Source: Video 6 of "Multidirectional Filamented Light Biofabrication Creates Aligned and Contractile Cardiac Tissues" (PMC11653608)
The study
The authors project filamented light into a cell-laden gelatin methacrylate (GelMA) hydrogel to form microfilaments and microchannels intended to guide cell orientation, and test how the projection directions affect the structure and contraction of the engineered heart tissue.

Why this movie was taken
It belongs to the optical flow analysis of tissues made with human iPSC-derived cardiomyocytes (45 million cells per mL, GelMA/Matrigel). This piece was printed in two layers with light projected at 90° to each other (design about 2 × 2 mm, 0.5 mm thick); a companion movie shows a tissue printed with one light direction. The grey image is the tissue. Overlaid arrows are computed pixel-wise velocity between frames (Farneback algorithm): colour codes direction on a hue wheel, and size and opacity scale with magnitude; length is enlarged 25 times and only 1% of pixels are sampled. Axis numbers appear to be pixels. There is no clock or scale bar; whether the tissue is electrically paced here, its culture age and the playback speed are not stated.

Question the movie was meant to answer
How does the two-layered tissue move over time, and in which directions do its different regions move?

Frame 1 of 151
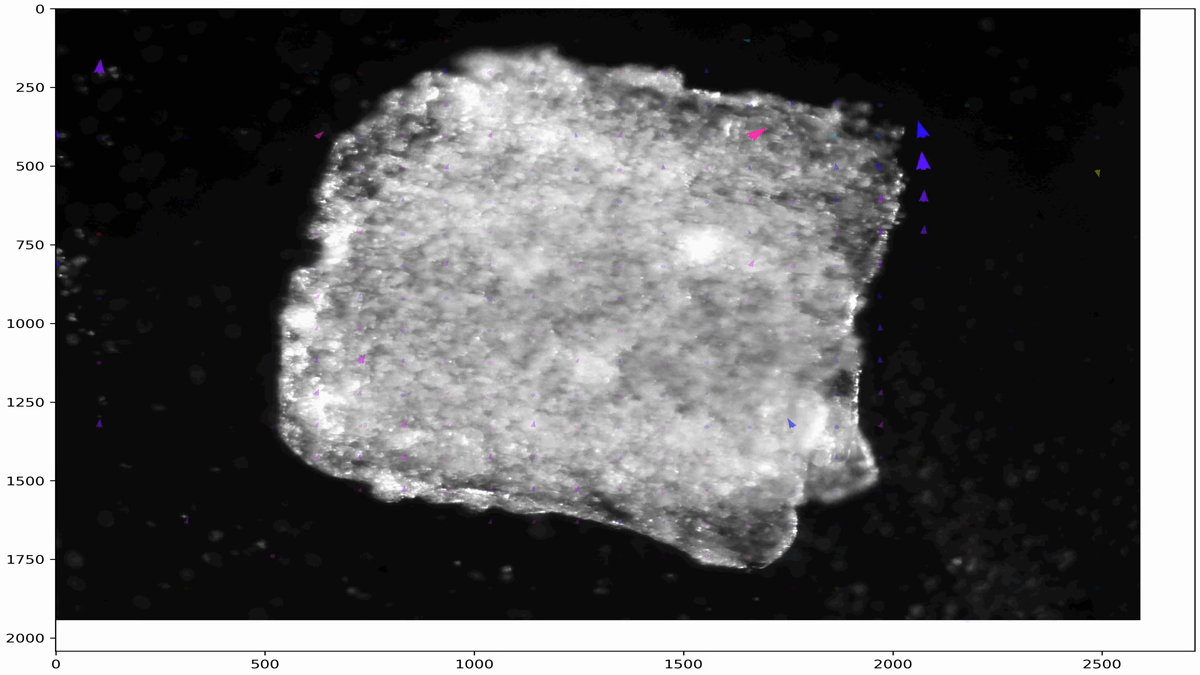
The tissue is in or near mechanical rest, between contractions or before one. Nearly all velocity vectors inside it are barely more than dots. Those along the lower half agree on a faint upward direction, as do the larger ones just beside the upper-right edge, so the piece may still be settling very slowly; the few isolated vectors are probably tracking noise.

The piece is a slab of human iPSC-derived cardiomyocytes packed in GelMA/Matrigel. In such cells, an action potential opens L-type calcium channels, the entering calcium triggers further release from the sarcoplasmic reticulum, and calcium binding to troponin lets myosin pull on actin. Sarcomeres shorten along each cell's long axis; gap junctions, where mature enough, spread excitation, and calcium reuptake with elastic recoil of cells and gel restores length.

Cell alignment should therefore set the direction of pull. The two layers were printed with light at 90°, so if cells follow the microfilaments, the layers should pull along crossed axes while mechanically bonded. The film will test whether regions move differently or the slab shortens as one. The surface shows a fine grain running mostly along one axis, perhaps the filaments of the layer in view, though sarcomeres and individual cell orientation are not resolved. The margins look free, so shortening could draw them inward.

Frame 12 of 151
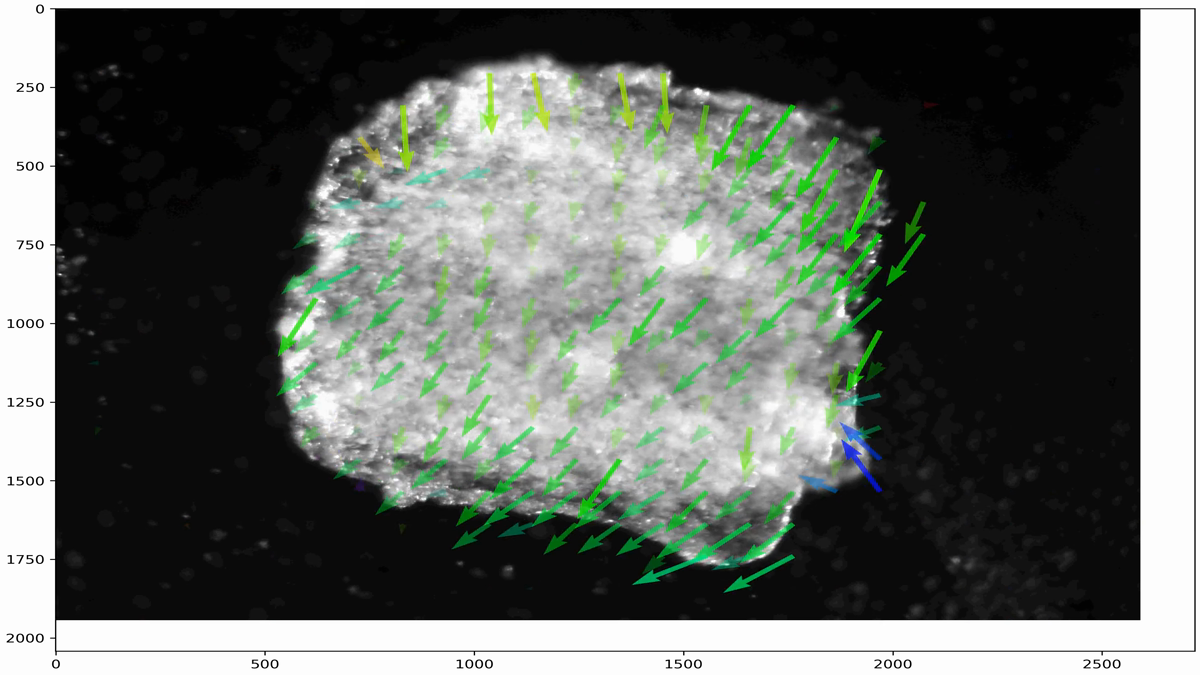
The slab starts a beat. After staying quiet through about frame 8, cardiomyocytes across it are pulled into motion within about two frames, so excitation has probably spread through the coupled cells faster than this sampling resolves. Spontaneous firing and pacing would look alike here.

The regions do not move alike. At frame 10 the motion circulates counterclockwise: the right side moves up, the upper right swings leftward, the left margin moves down and the lower margin moves right. By frame 12 most vectors have turned downward and leftward, while the small lower-right flap is drawn inward. The upper margin and upper-right corner have moved in and the outline is rounder, so the tissue has actually shortened rather than only shifted. Much of the lower-left, however, moves outward, which implies bulk displacement too.

A twist followed by inward pull would fit two bonded layers pulling along crossed axes, but uneven anchorage, drag or staggered activation could also produce it.

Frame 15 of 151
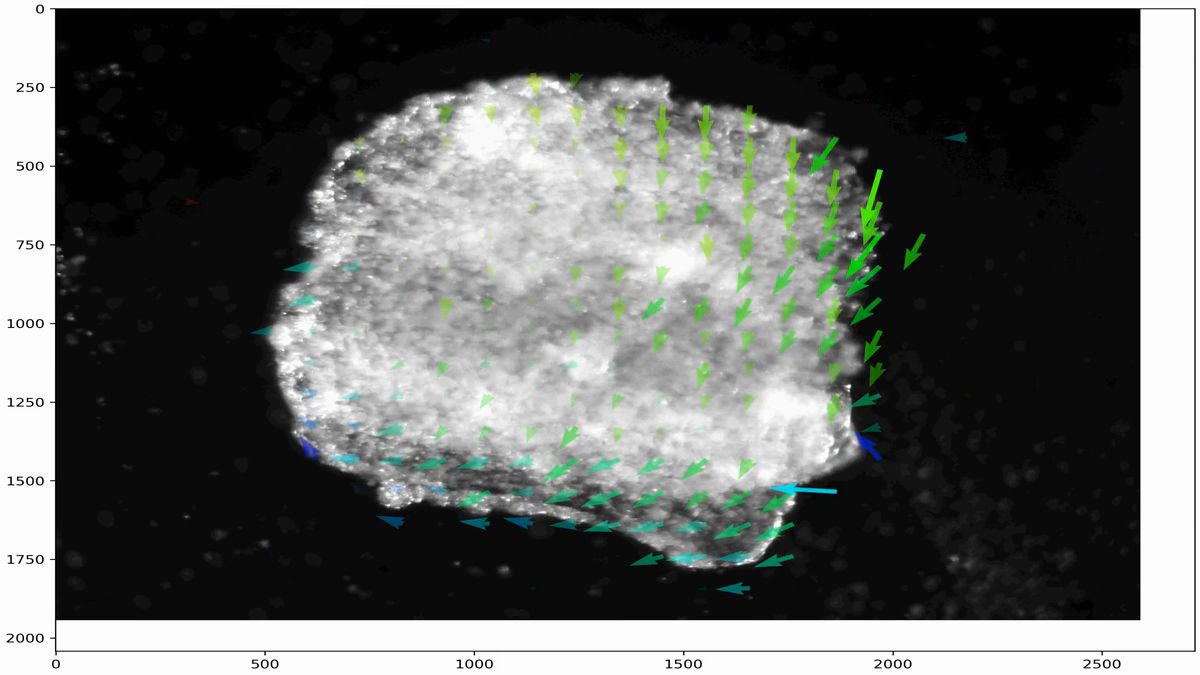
The beat is now nearing its mechanical peak, but regions reach it at different times. The upper-left interior is almost still by frame 15, presumably because active tension there is balanced by stretched gel and neighbouring tissue. The centre is slowing but still moves, and the right side and the lower margin move faster. A slow velocity here means little further length change, not loss of force.

Shortening is uneven. The margin opposite the flap has kept moving inward while the flap tip hardly advances, so the slab is about 4% shorter along that axis; its width has fallen by about 2%, and the left margin edges outward. The axis of stronger shortening crosses the visible surface grain, so the deeper, perpendicular layer may be contributing, although tilting or curling out of plane could foreshorten the slab similarly.

The residual motion has turned clockwise: the right side moves down, the lower margin left and the lower-left corner slightly up. This reverses the initial counterclockwise swing, suggesting an untwisting or staggered pull between coupled regions, but bulk drift is still mixed in.

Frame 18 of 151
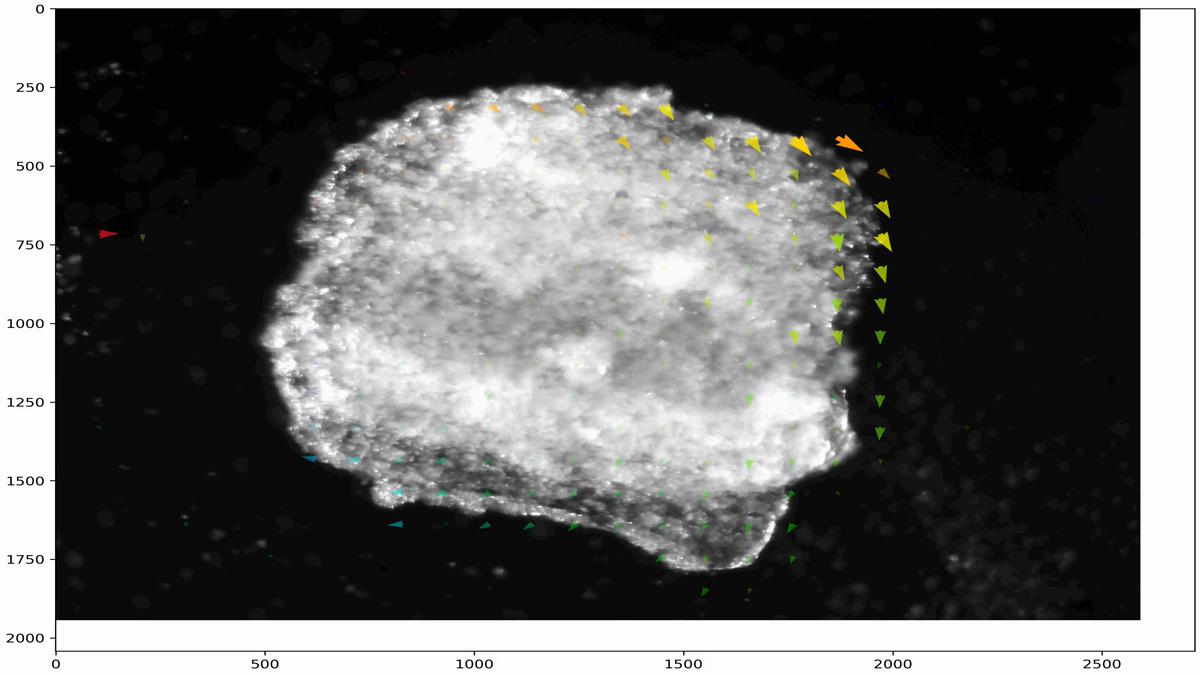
The slab finishes shortening and settles into a brief contracted hold. Cardiomyocyte tension is now probably balanced by strained gel and neighbouring tissue, although calcium and force are not measured. The right third drives this last phase: its downward motion persists through 16 and 17 and has almost faded by 18. The lower margin and flap slow first, by frame 17, and the upper-right corner last.

The slab is now about 6% shorter across the surface grain than at rest, because the upper margin has moved far inward while the flap tip barely advances. The left margin lies slightly further out, but the right margin has come in further, so the slab is also 1–3% narrower along the grain. Its visible area has fallen by about 9%. A nearly incompressible gel should then thicken out of plane, and tilting or curling could hide some area too. Speed rises from left to right, so clockwise rotation or shear also contributes, perhaps around a better-anchored left side.

At frame 18 the upper-right corner turns outward. This could be early relaxation or a late sideways bulge, since it still moves downward too.

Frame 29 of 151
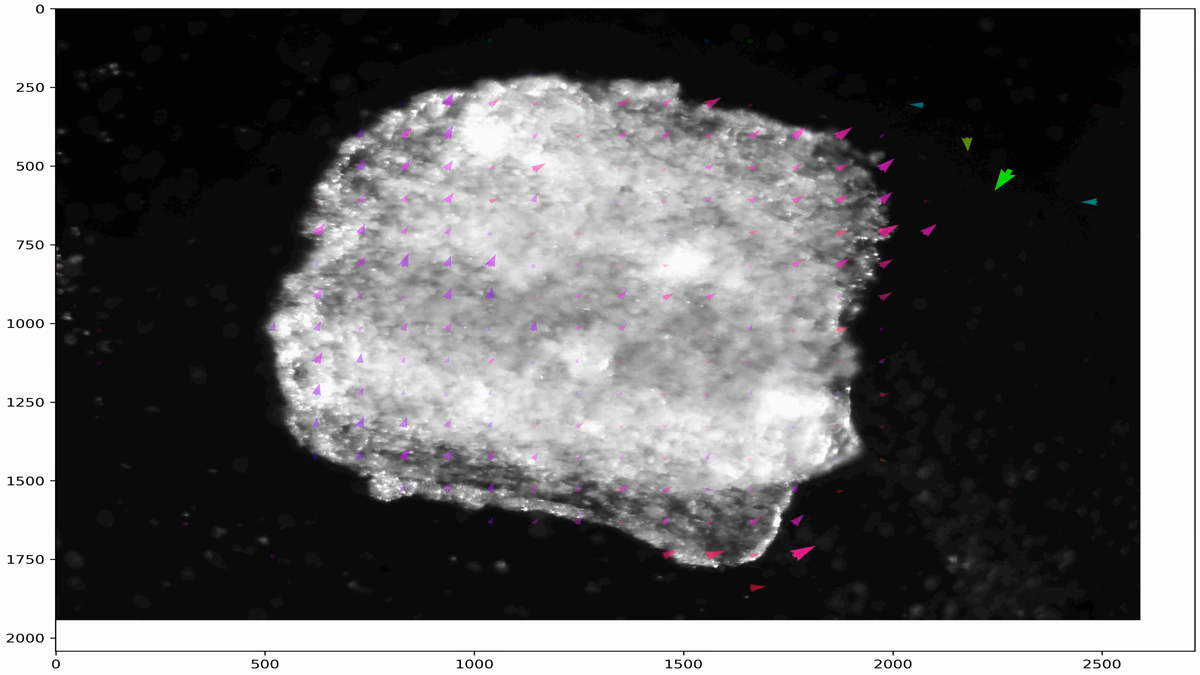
The slab comes out of its hold and begins to relax slowly. Motion almost vanishes at frame 20. At 21–22 nearly the whole tissue moves upward together, and it then creeps up and rightward through 29. The velocity vectors fluctuate, but the upper margin backs out at a fairly even pace, so this is one slow release rather than a jump. Debris just below the slab rises with its lower margin while debris farther off hardly moves, so a camera jolt is unlikely and the medium is being carried along.

The upper margin moves outward about twice as far as the flap tip follows it, so the slab re-lengthens along the axis it shortened, on top of a bulk shift. The left margin draws back in while the upper right moves outward. Calcium reuptake probably lets cross-bridges detach gradually, with strained gel and cells recoiling as tension falls. Only about a fifth of the lost length has returned.

Relaxation roughly reverses the down-left pull of frame 12, but is more uniform, without the earlier circulation, so staggered activation may have shaped that swing. The upper-right corner's outward turn at 18 now looks like the end of contraction, since it stopped before the upward recoil.

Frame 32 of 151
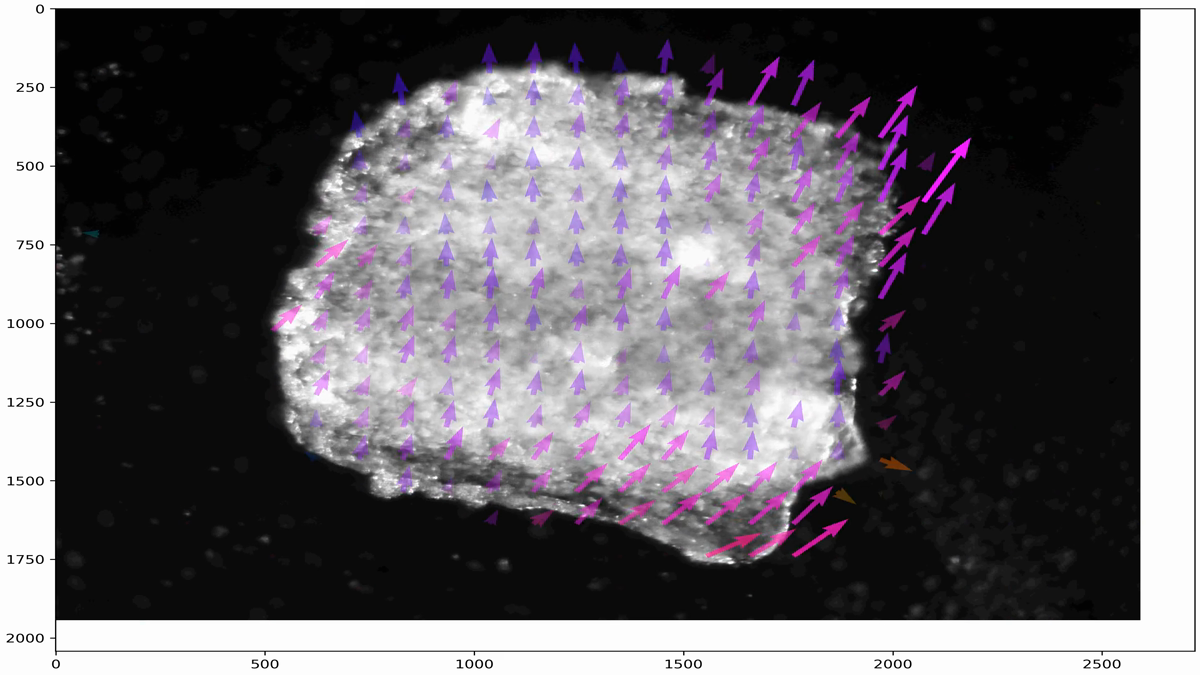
The slab recoils much faster than its slow creep, so relaxation comes in at least two phases. After near stillness at frame 30, the right margin and the flap move outward to the right at frame 31 while the centre and left barely move. By 32 almost the whole tissue moves upward, fastest at the upper-right corner, while the lower margin and flap go up and right.

The upper margin ends further outward and the flap tip hardly advances, which means re-lengthening rather than a new contraction. The steeper motion on the right adds counterclockwise rotation, opposite to the late contraction and again consistent with a better-held left side.

Simple viscoelastic decay should not speed up. Isolated cardiac myofibrils do relax slowly and then fast: cross-bridges first detach while sarcomeres hold their length, then a few sarcomeres give and the rest follow (PMC7932984). The slab may show a tissue-scale version of this, with the right side or one layer giving first. A brief mechanical catch, or a new activation starting with outward motion, cannot be excluded without calcium or pacing data.

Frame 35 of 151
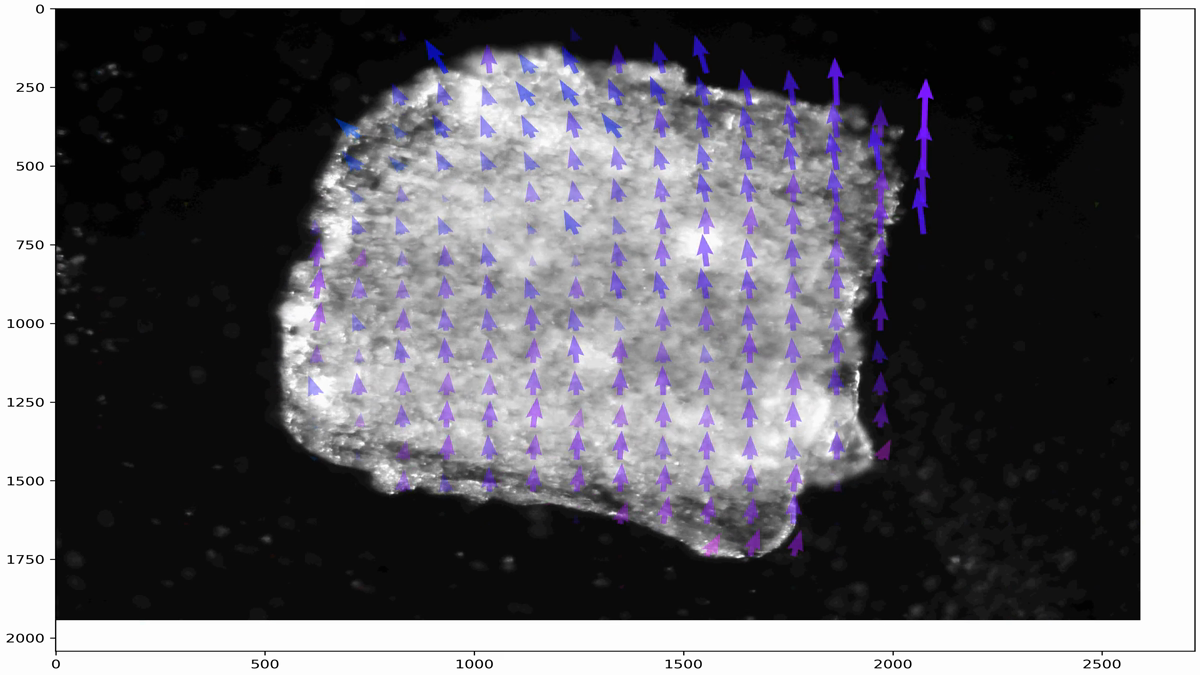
The slab is in its main relaxation, and the second recoil turns out to be a sustained release rather than a brief jump. Nearly all regions keep moving upward from frame 32 through 35. The upper margin advances about twice as far as the flap tip, so the cardiomyocytes and gel re-lengthen while the whole piece also shifts. Debris just below the slab rises with the lower margin, while debris far to its left stays put, so the recoil drags nearby medium along. The duration makes the mechanical catch I proposed less likely and fits better with cross-bridges letting go across the coupled tissue as calcium falls, although calcium is not measured.

The recoil also changes direction. The upper right swings from up-right to upward by frames 33–34, and at 35 the upper part turns up and left; the flap and lower margin lose their rightward pull only at 35. With the right side faster than the upper left, the tissue keeps rotating counterclockwise, undoing the clockwise swing of late contraction. Crossed layers releasing at different times could steer this, but so could a better-held left side.

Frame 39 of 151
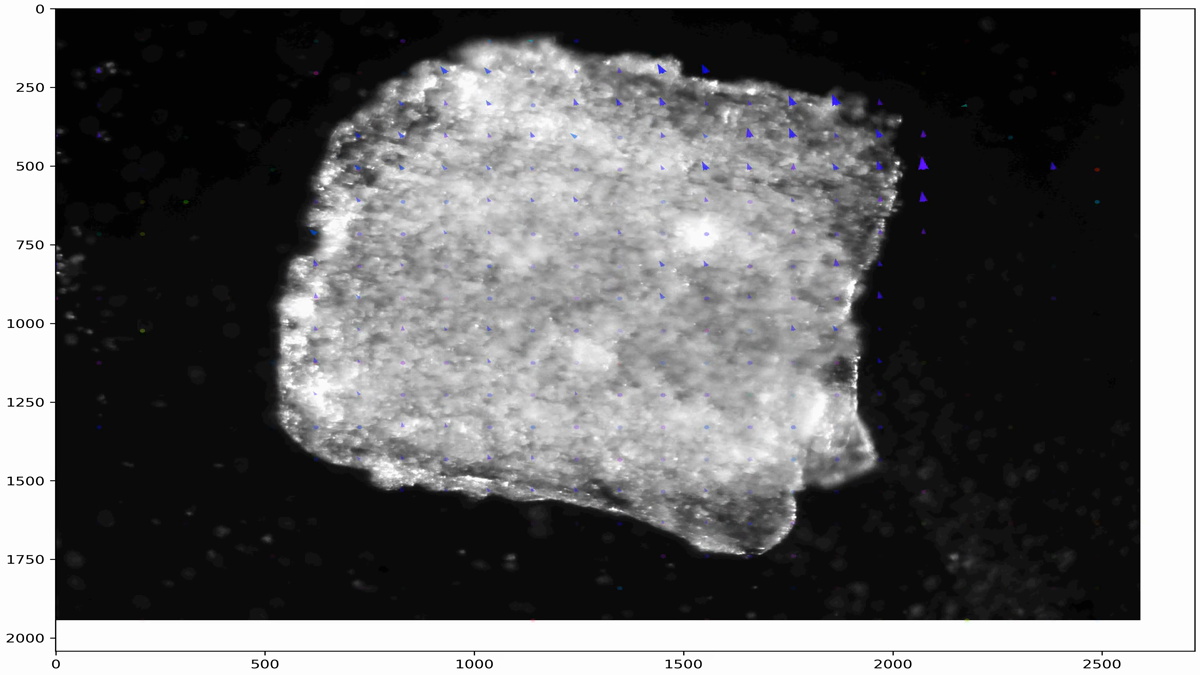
The slab finishes its main recoil and returns to near rest, with most cross-bridge tension probably released and the gel and cells close to a balanced length. Upward motion weakens at frame 36, holds up in the upper right through 37, then falls sharply across the whole tissue at 38. Only a faint up-and-left creep remains along the upper and upper-right margin at 39.

The left side and lower margin are the slowest from 36 on, and the upper right stops last, as it did at the end of contraction. This asymmetry in both phases favours a mechanical cause, such as the freer right side travelling further, over late activation alone. The upper margin again advances more than the flap tip, so the slab has lengthened to almost its starting length, and its outline is squarer.

The leftward turn seen in the upper part at 35 spreads to much of the tissue by 37. Sideways bulging reversing as the slab re-lengthens could contribute, but bulk rotation would too. Since relaxation nearly stalled once before, this stillness may not be final.

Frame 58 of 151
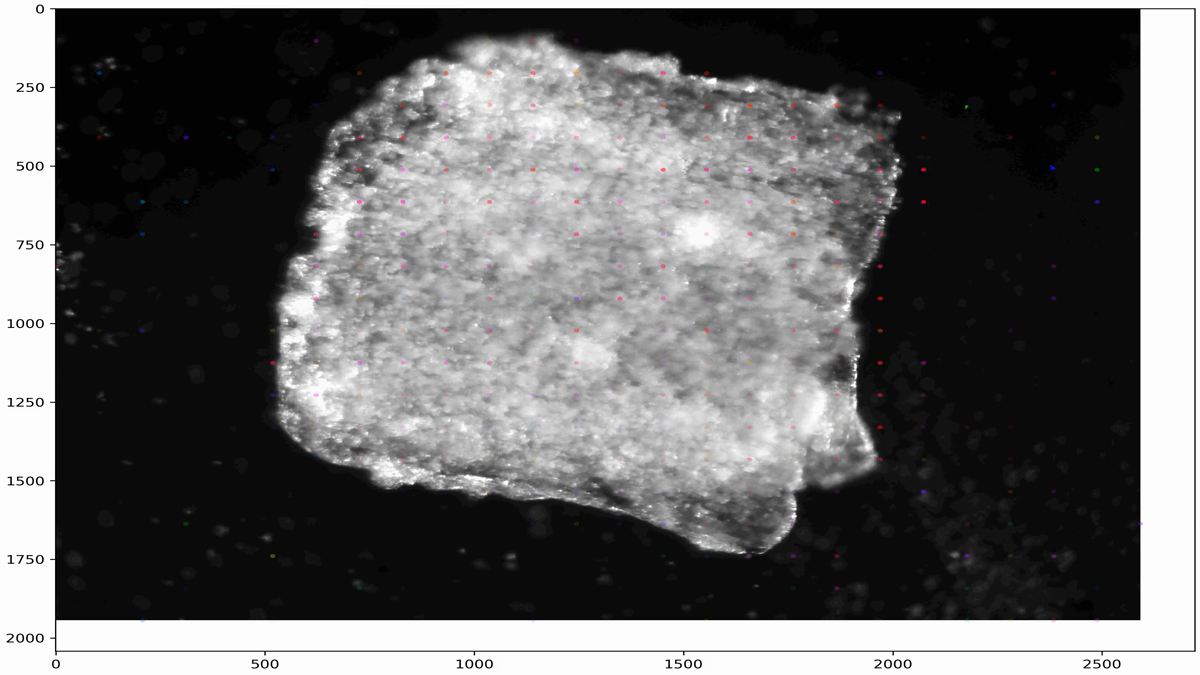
The slab is in diastole, and the quiet after frame 39 has lasted, so the second recoil appears to have completed the release: no third step of comparable size follows. Vectors inside the tissue nearly vanish through frames 42–49, and the outline, flap and corners hold almost the same position through 58. The cardiomyocytes are probably polarised with low calcium and few cycling cross-bridges, while the gel and passive cell stiffness set the resting shape, though none of this is measured.

A very faint creep remains. The slab edges upward by only about 0.3% of its length between frames 39 and 56 and slows as it goes, and the right side moves more than twice as far as the left. No margin is drawn inward, and the beat's strong down-left pull is absent. This one-way, fading course is what residual viscoelastic settling would show; weak asynchronous activity is unsupported. The direction of single faint vectors, such as the rightward ones at 58, is too small to read on its own. The pause fits either a spontaneous pacemaker interval or paced rest.

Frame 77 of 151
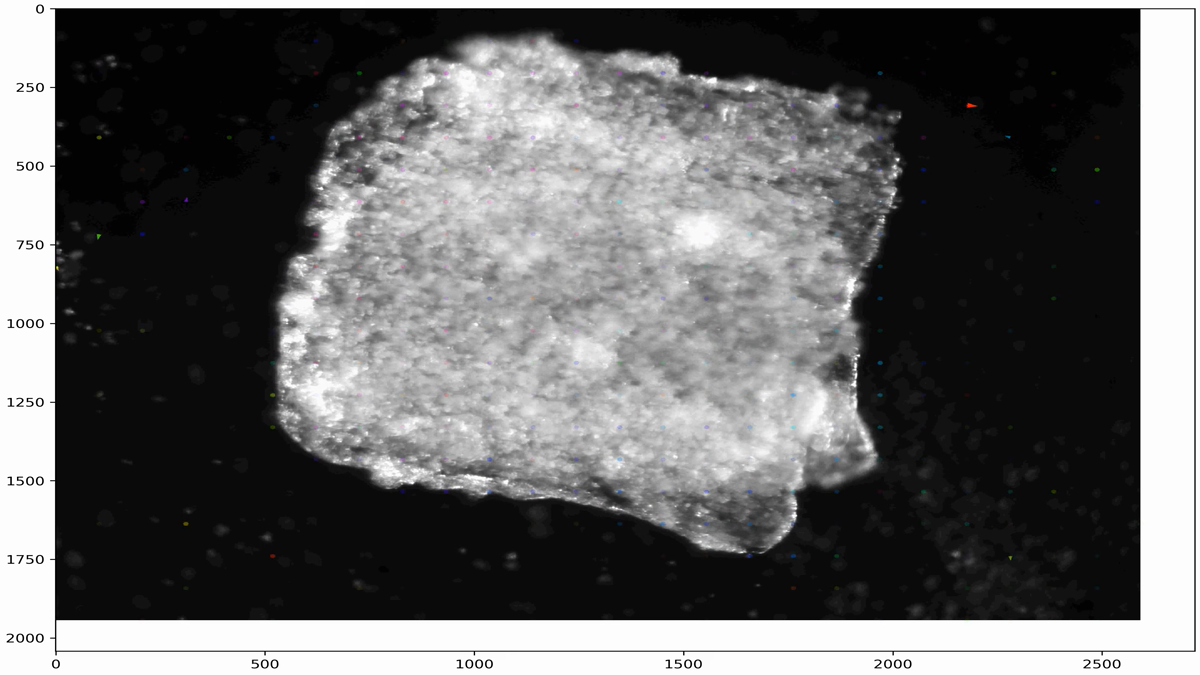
The slab stays in diastole. It has now rested for longer (about frames 39–77) than the whole beat took (about 9–39), with the outline, flap and corners unchanged. Nothing resembles the down-left pull of a contraction, so the cardiomyocytes are probably still between action potentials, with few cross-bridges cycling.

The faint vectors point different ways at different frames, such as slightly downward at 61, upward at 67 and nearly still at 71–74. These are wobbles around an almost fixed position: the slab's net travel since frame 58 is about 0.1% of its length, still upward and slower than before. That continues the fading, one-way course expected of viscoelastic settling, so the small reversals need no separate cause, though slight sway or tracking noise probably adds to them.

The right side has crept roughly twice as far as the left, and it also travelled furthest during the beat. That fits a freer right side. A weak local twitch is possible, but no margin is visibly drawn inward.

